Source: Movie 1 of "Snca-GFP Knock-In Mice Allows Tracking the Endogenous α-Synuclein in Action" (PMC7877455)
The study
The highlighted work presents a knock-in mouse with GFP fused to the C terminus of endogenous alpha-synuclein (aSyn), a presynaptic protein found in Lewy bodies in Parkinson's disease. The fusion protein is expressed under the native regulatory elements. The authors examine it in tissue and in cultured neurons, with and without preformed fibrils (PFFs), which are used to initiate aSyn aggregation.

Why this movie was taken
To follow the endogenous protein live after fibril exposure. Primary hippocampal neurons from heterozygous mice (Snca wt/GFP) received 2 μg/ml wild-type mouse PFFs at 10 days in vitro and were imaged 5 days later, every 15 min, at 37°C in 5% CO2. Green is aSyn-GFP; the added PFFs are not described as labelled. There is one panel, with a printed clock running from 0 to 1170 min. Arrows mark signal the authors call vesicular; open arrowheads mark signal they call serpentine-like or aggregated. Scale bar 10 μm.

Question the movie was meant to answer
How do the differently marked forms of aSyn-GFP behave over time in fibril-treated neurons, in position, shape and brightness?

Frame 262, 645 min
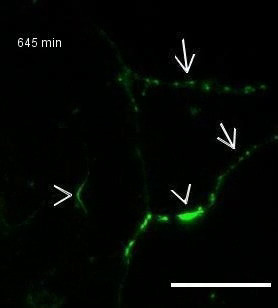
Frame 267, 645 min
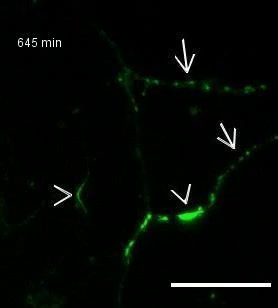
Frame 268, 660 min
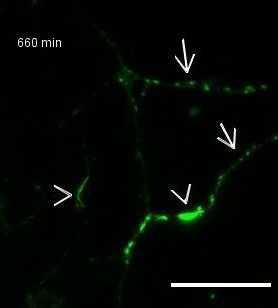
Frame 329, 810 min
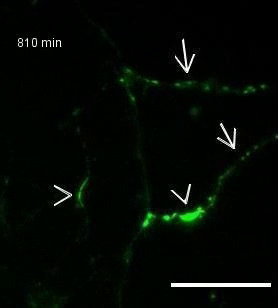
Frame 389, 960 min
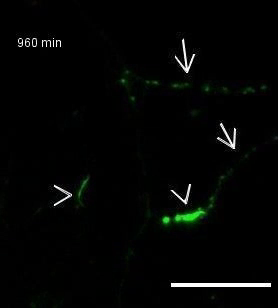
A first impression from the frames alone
Separate aSyn-GFP deposits stop shuffling and move one way into a queue against the swelling. Seen: for about 11 h the deposits below the bend join and part with little net travel. From about 690-735 min the lowest deposit leaves its site, reaches the bend by about 795-810 min, and by 900 min the bright material lies between bend and swelling. By 960-990 min a lobe abuts the swelling and a rounded spot trails behind it. The old sites are left with only faint signal, and material arrives from one side only. Inference: this could be slow pulling or interrupted transport into an obstruction, or collection of small seeds by a larger inclusion. A late switch from back-and-forth motion to directed convergence is not predicted by simple templated growth in place.

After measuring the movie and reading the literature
Synuclein clumps swept one way into bigger clump
In one fibril-treated mouse neuron culture, a row of glowing synuclein clumps that had only crept along for half a day was swept about six micrometres in three hours up against a large, stationary clump, possibly because the tip of the thin nerve branch carrying them pulled back.

The movement is real, but it is one event in one chain in one field. The far edge of the synuclein-GFP deposits creeps toward the large swelling at about 0.18 µm/h for twelve hours, runs at about 1.4 µm/h from roughly 735 to 900 min, then creeps again. The 5.5 µm covered between 690 and 900 min lies well outside the earlier fluctuations at all three thresholds tested. The clock is continuous, and debris and a crossing fibre barely move. Dim structures halve abruptly at 810-840 min, which exaggerates the emptying of the old sites, but the run begins more than an hour earlier. The first account needs one correction: the edge had already advanced about 2.3 µm in the same direction, so this is an acceleration rather than a switch from aimless motion.

All five bright deposits on that side left their places, ending as two lobes next to the swelling; one dim spot stayed behind. The farthest material moved first and piled onto a deposit at the bend that had not moved. The pile waited, jumped about 1.3 µm in one interval, and became a round spot beside the swelling, whose edges stay fixed. Independent transport or uniform shortening of a bundle would not naturally give that order.

With contrast raised, a second thin process runs through the bend and stays put throughout. The simplest reading is two crossing neurites, the deposit-bearing one pulling back its tip. A test added for this report agrees: the connector between bend and deposits fell from 0.84 to 0.41 of fibre brightness, and after halo correction was under half the fibre in 12 of 13 late frames. It cannot decide the matter, because an axon emptied of synuclein-GFP would look equally dark. The residual spot, the lack of recoil of the crossing fibre, and the non-proportional dimming also count against certainty. I put tip retraction at about 50%, cargo movement in a surviving axon at 30%, and contraction or fusion at 12%. The speed is far below published fibril transport and axonal microtubule flow. Cause is untested; light could be the trigger.

The highlight article already states that the movie shows integration into a larger accumulate, and the original paper speaks of atypical motility. What remains new is the timing, order and possible retraction. No figures could be opened. I found no paper in ten searches tracking deposits swept this way. A membrane fill with unseeded and reduced-light controls would settle whether the neurite shortened or the cargo moved.

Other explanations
1. Movement of cargo inside a persisting axon by slow flow or motor pulling into an obstruction, leaving the shaft emptied of aSyn-GFP (first reader's idea). For: a dim residue stays at the old site; an emptied shaft would be as dark as a lost one. Against: far end goes first as a sweep; speed about 0.02 µm/min is about tenfold below axonal microtubule flow (0.23 µm/min) and thousands of times below fibril transport (1.11 µm/s). Probability 0.30.
2. Contraction of a continuous fibrillar bundle, or fusion and recruitment of seeds by the inclusion. For: deposits reach and touch the swelling. Against: bend deposit waits until the pile arrives, so no uniform shortening; swelling size hardly changes. Probability 0.12.
3. Light damage or culture illness as trigger of retraction (a cause, not a separate motion). About 50 exposures precede the event; a focused blue spot of far higher intensity retracts neurites. Cannot be excluded.
4. Focus change, drift, or fading in one place with appearance in another. Against: continuous tracks, stable debris and fibre, onset before the dimming. Probability below 0.05.
5. Convergence everywhere. Upper-process beads stay put.

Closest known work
Nearest opened: PMC7877455 (read in full), same movie, already states integration into a larger accumulate. Left as new: the kinetics (acceleration at about 735 min), far-end-first order, hold and jump, and the possible tip retraction; all from 1 event.
PMC7470929 (opened, passages): source of the movie; atypical motility only.
PMC12009960 (opened, passages): labelled fibrils move retrogradely at 1.11 µm/s as single puncta; here host aSyn-GFP deposits move as a pile, thousands of times slower.
PMC4650722 (opened, passages): overexpressed aSyn slows vesicle transport and speeds axon breakdown after crush; dying-back discussed, no sweeping of deposits in passages seen.
PMC9635824 (opened, passages): microtubule flow toward the soma, 0.23 µm/min in axons; no aSyn, younger neurons.
PMC6890775 (opened, passages): blue light retracts neurites; no aggregates.
PMC13353426 (opened, passages): neuritic before somatic aggregates at fixed times.
PMC9736441 (opened, passages): mobile intranuclear aSyn-GFP rods in vivo.
PMC7456087, PMC8782830: abstract openings only, not opened.
Ten searches, limited index; Osterberg 2015 was not retrieved.

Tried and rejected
Stage drift. Clock jumps or splices (none). Threshold dependence (same course at 70-140; noisy at 170 around 720-750 min). Uniform contraction (bend deposit waits). Recoil of the crossing fibre on release, which tension would predict: not seen above about 1.5 px, counts mildly against. Mass budget between deposits and swelling: unusable, dimming is non-proportional. No net travel before 690 min: rejected, about 2.3 µm of creep. First look at the connector was inconclusive; the halo-corrected test favours loss of labelled connector.

